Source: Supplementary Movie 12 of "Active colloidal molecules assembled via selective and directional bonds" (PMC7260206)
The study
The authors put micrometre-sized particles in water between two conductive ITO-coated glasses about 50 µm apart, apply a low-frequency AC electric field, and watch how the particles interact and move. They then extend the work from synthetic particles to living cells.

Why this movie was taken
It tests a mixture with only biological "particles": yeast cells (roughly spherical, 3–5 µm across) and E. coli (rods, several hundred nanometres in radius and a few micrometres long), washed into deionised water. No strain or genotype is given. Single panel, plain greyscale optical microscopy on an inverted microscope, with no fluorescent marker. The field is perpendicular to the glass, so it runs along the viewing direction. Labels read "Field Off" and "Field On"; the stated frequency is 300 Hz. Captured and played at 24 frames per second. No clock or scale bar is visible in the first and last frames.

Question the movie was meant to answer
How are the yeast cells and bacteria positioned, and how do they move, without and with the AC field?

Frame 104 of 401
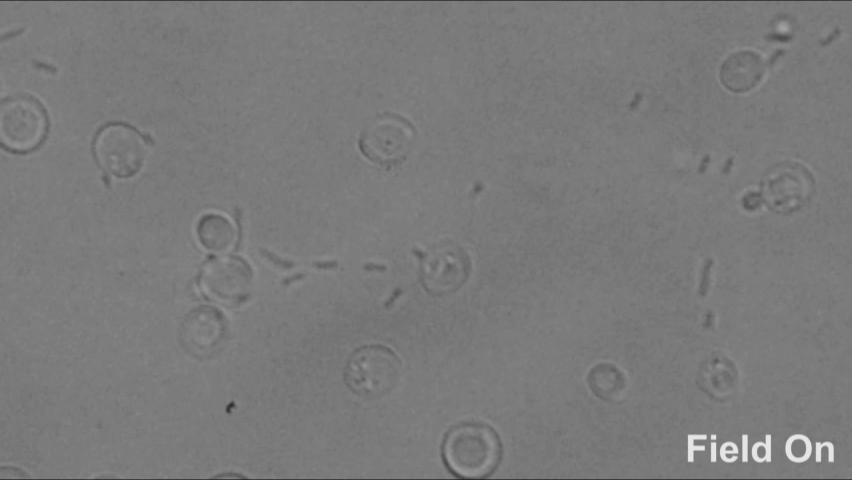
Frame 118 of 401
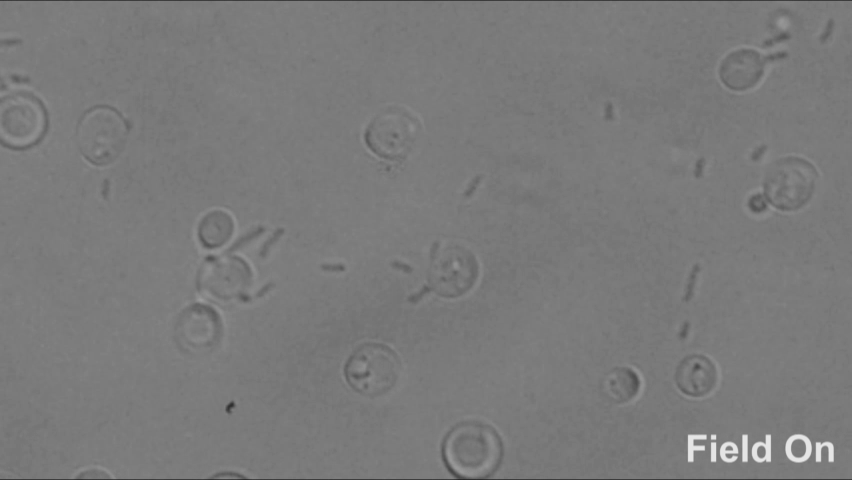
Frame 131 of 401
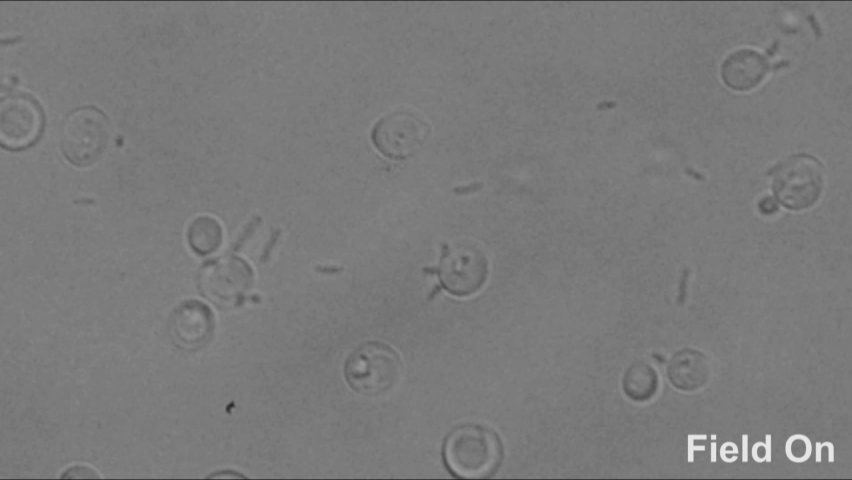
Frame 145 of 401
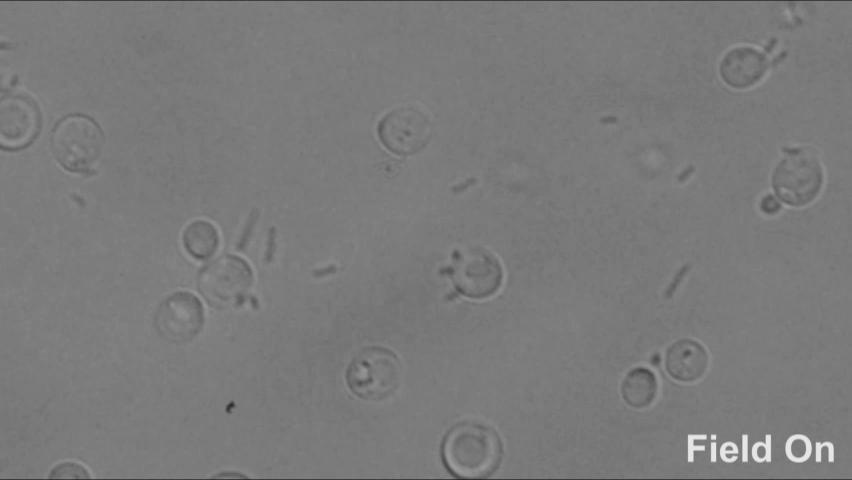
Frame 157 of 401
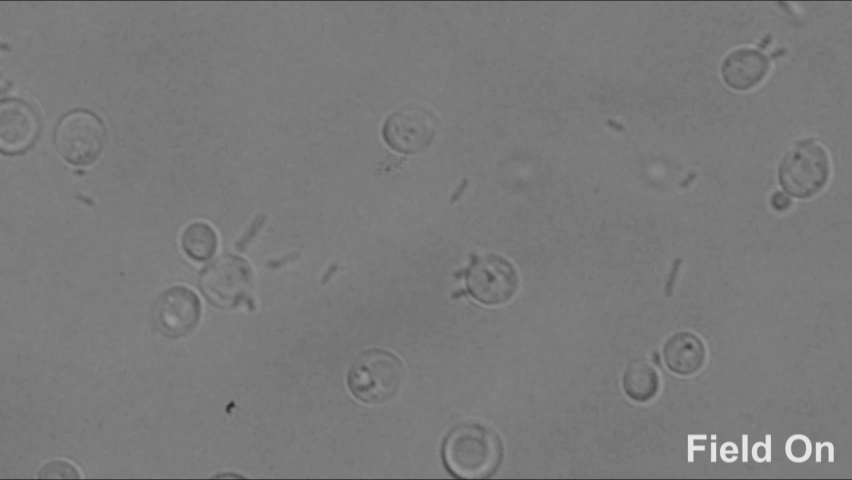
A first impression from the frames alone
A yeast with an attached bud-like body may be a ready-made asymmetric swimmer. In the frames, this yeast barely travels before the field beyond the shared slow drift. It then moves up and right by roughly half a diameter over about the first 2.5 s with the field on, with the large cell leading and the attached body behind. It moves little once a rod sits on the opposite edge. Asymmetric colloidal pairs on an electrode are known to propel themselves. Inference: a budded yeast could do this alone, so its cell-cycle stage would set whether it moves. Early rods on its upper edge sit ahead of the motion, which argues against the rods pushing it. The body could instead be debris, and one cell cannot separate this from chance.

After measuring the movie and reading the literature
Does a bud make yeast swim by itself?
The yeast in this movie moves no faster along its own axis with the field on than off, and an unbudded neighbour moves just as far; one yeast with a bud-like side body in a companion movie does keep moving body-last, but without a field-off comparison.

The test this claim needs, budded yeast alone with the field off and then on against unbudded cells, cannot be run from these movies. The two cells seen in both states do not pass it.

An electric field perpendicular to an electrode can drive a lopsided pair of particles, because flow is unequal around its large and small ends. The first reader asked whether a yeast with its own small attached body is such a swimmer without help from bacteria.

The motion is real. After the label change the flagged yeast (1 of 1) moved 24 px, about half a diameter, up and right with the large cell ahead. But it was already advancing along the same axis at 9.6 px/s before, and made 9.9 px/s after. One unbudded neighbour, rod-free at that time, also moved 24 px. From frame 161 to 400, field still on, axial motion was close to zero. The pre-field drift may have stopped at switch-on, so some propulsion is not excluded. What does change with the field is orientation: the axis was steady until about frame 99, when 9 of 12 tracked yeasts changed appearance, then turned about 48 degrees by frame 161. Rods do not explain the travel: one arrived at about frames 120-125, on the leading side, and travel continued for 1.5 s.

One companion movie is kinder to the idea. In Movie 11, at 2,000 Hz, 1 large yeast with a pale lobed appendage and no visibly bound sphere moved mother-first in 12 of 12 one-second blocks, mean 13.4 px/s, with little sideways motion, while its axis swung 159 degrees. One bare yeast gave -3.9 px/s on that axis; two sphere-bearing yeasts averaged 34 and 25. Against it: no field-off segment, a weak shift null (up to 10.3 px/s), and 2 of 12 blocks negative after subtracting the bare yeast. In Movie 13 a budded cell sped up from about 1 to 22 px/s, but so did 3 of 3 unbudded neighbours; Movie 14 has one out-of-focus pair with substantial sideways motion. Seen: body-last travel. Untested: that the body is a bud, that it is the motor, and any role of the cell cycle.

The source paper states the mechanism and bigger-end-first rule, and shows yeast driven by spheres or bacteria. Passages read do not report bud-driven yeast; dumbbell yeast appear in a binding caption. PMC10558450 already shows yeast, including a doublet, migrating in a 250 Hz in-plane field. The flagged cell does not show what was claimed; the idea is plausible, ordinary physics and a new case of a known kind at most.

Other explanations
(1) The attached body drives this yeast at 300 Hz: about 25%. For: mother leads; Movie 11. Against: no change in axial speed at switch-on, unbudded neighbour equal, and almost no axial motion from frame 161 to 400 with the field still on, although a rod on the far side might balance it (inference).
(2) E. coli rods push it: about 5%. The rod arrives 18-23 frames after the label change and sits ahead of the motion.
(3) Long-range flow or attraction from other cells: about 10%. Unbudded cells move in assorted directions after switch-on; in Movie 13, 3 of 3 unbudded cells sped up.
(4) The body is debris rather than a bud: cannot be excluded, no stain. It keeps a nearly fixed distance through a 73 degree turn. It is dark and bead-like in Movie 12, pale and lobed in Movie 11. The physics could be the same; the cell-cycle inference would fail.

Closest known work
PMC10558450 (passages opened) is nearest. Same: yeast cells, including a yeast doublet, migrate in an AC field at 250 Hz; asymmetric silica dimers generally go larger-sphere-first; the effect is claimed for charged asymmetric dielectric particles; it cites earlier propulsion of asymmetric dimers on an electrode in a vertical field. Differs: in-plane field with remote electrodes (CPEP, not electrode EHD flow). What would be left as new: mother-first travel of budded yeast over an electrode in a perpendicular field, and any dependence on bud stage.
PMC7260206 (source, passages opened): same device and mechanism, separate ligands instead of a bud.
PMC10968096 (abstract opening only): yeast rotated by induced-charge electroosmosis vortices; rotation rather than bud-driven travel.
PMC8279480 (abstract opening only): patchy ellipsoids propelled in AC fields; synthetic.

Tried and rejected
Field-onset propulsion in Movie 12: not shown, axial speed equal off and on. Rod pushing: rejected on timing and position.
Movie 13 (1,500 Hz): template tracking of bud and neck of an edge-clipped budded yeast gave about 1 px/s off and 22 px/s on, left-down, away from the bud. But 3 of 3 unbudded neighbours also sped up, from 7-11 to 18-29 px/s, and the mother centre was out of frame: compatible only. The circle tracker slipped there and the automatic label detector failed; those numbers were discarded.
Movie 14 (800 Hz, 3x sped up): a large yeast with a smaller attached cell gave mean 17 px/s in display time along the axis, but perpendicular 8 and the first of 8 blocks negative (-4.2). One yeast in frame stayed put (net 1,-4 px); others travelled; the large cell was out of focus: compatible only.
Movie 15: dumbbell yeasts visible, but speed-up and apparent stage moves prevent a fair test. Movie 10: opened, never viewed.
Movie 11 weaknesses: no field-off segment seen; the circular-shift null is weak, 5 of 11 shifts give more than 2.5 px/s and up to 10.3 because the axis turns slowly; after subtracting the bare yeast, 2 of 12 blocks turn negative (18.0, sem 4.5), though that bare cell itself wanders. A second bare yeast was tracked but not projected on the axis.

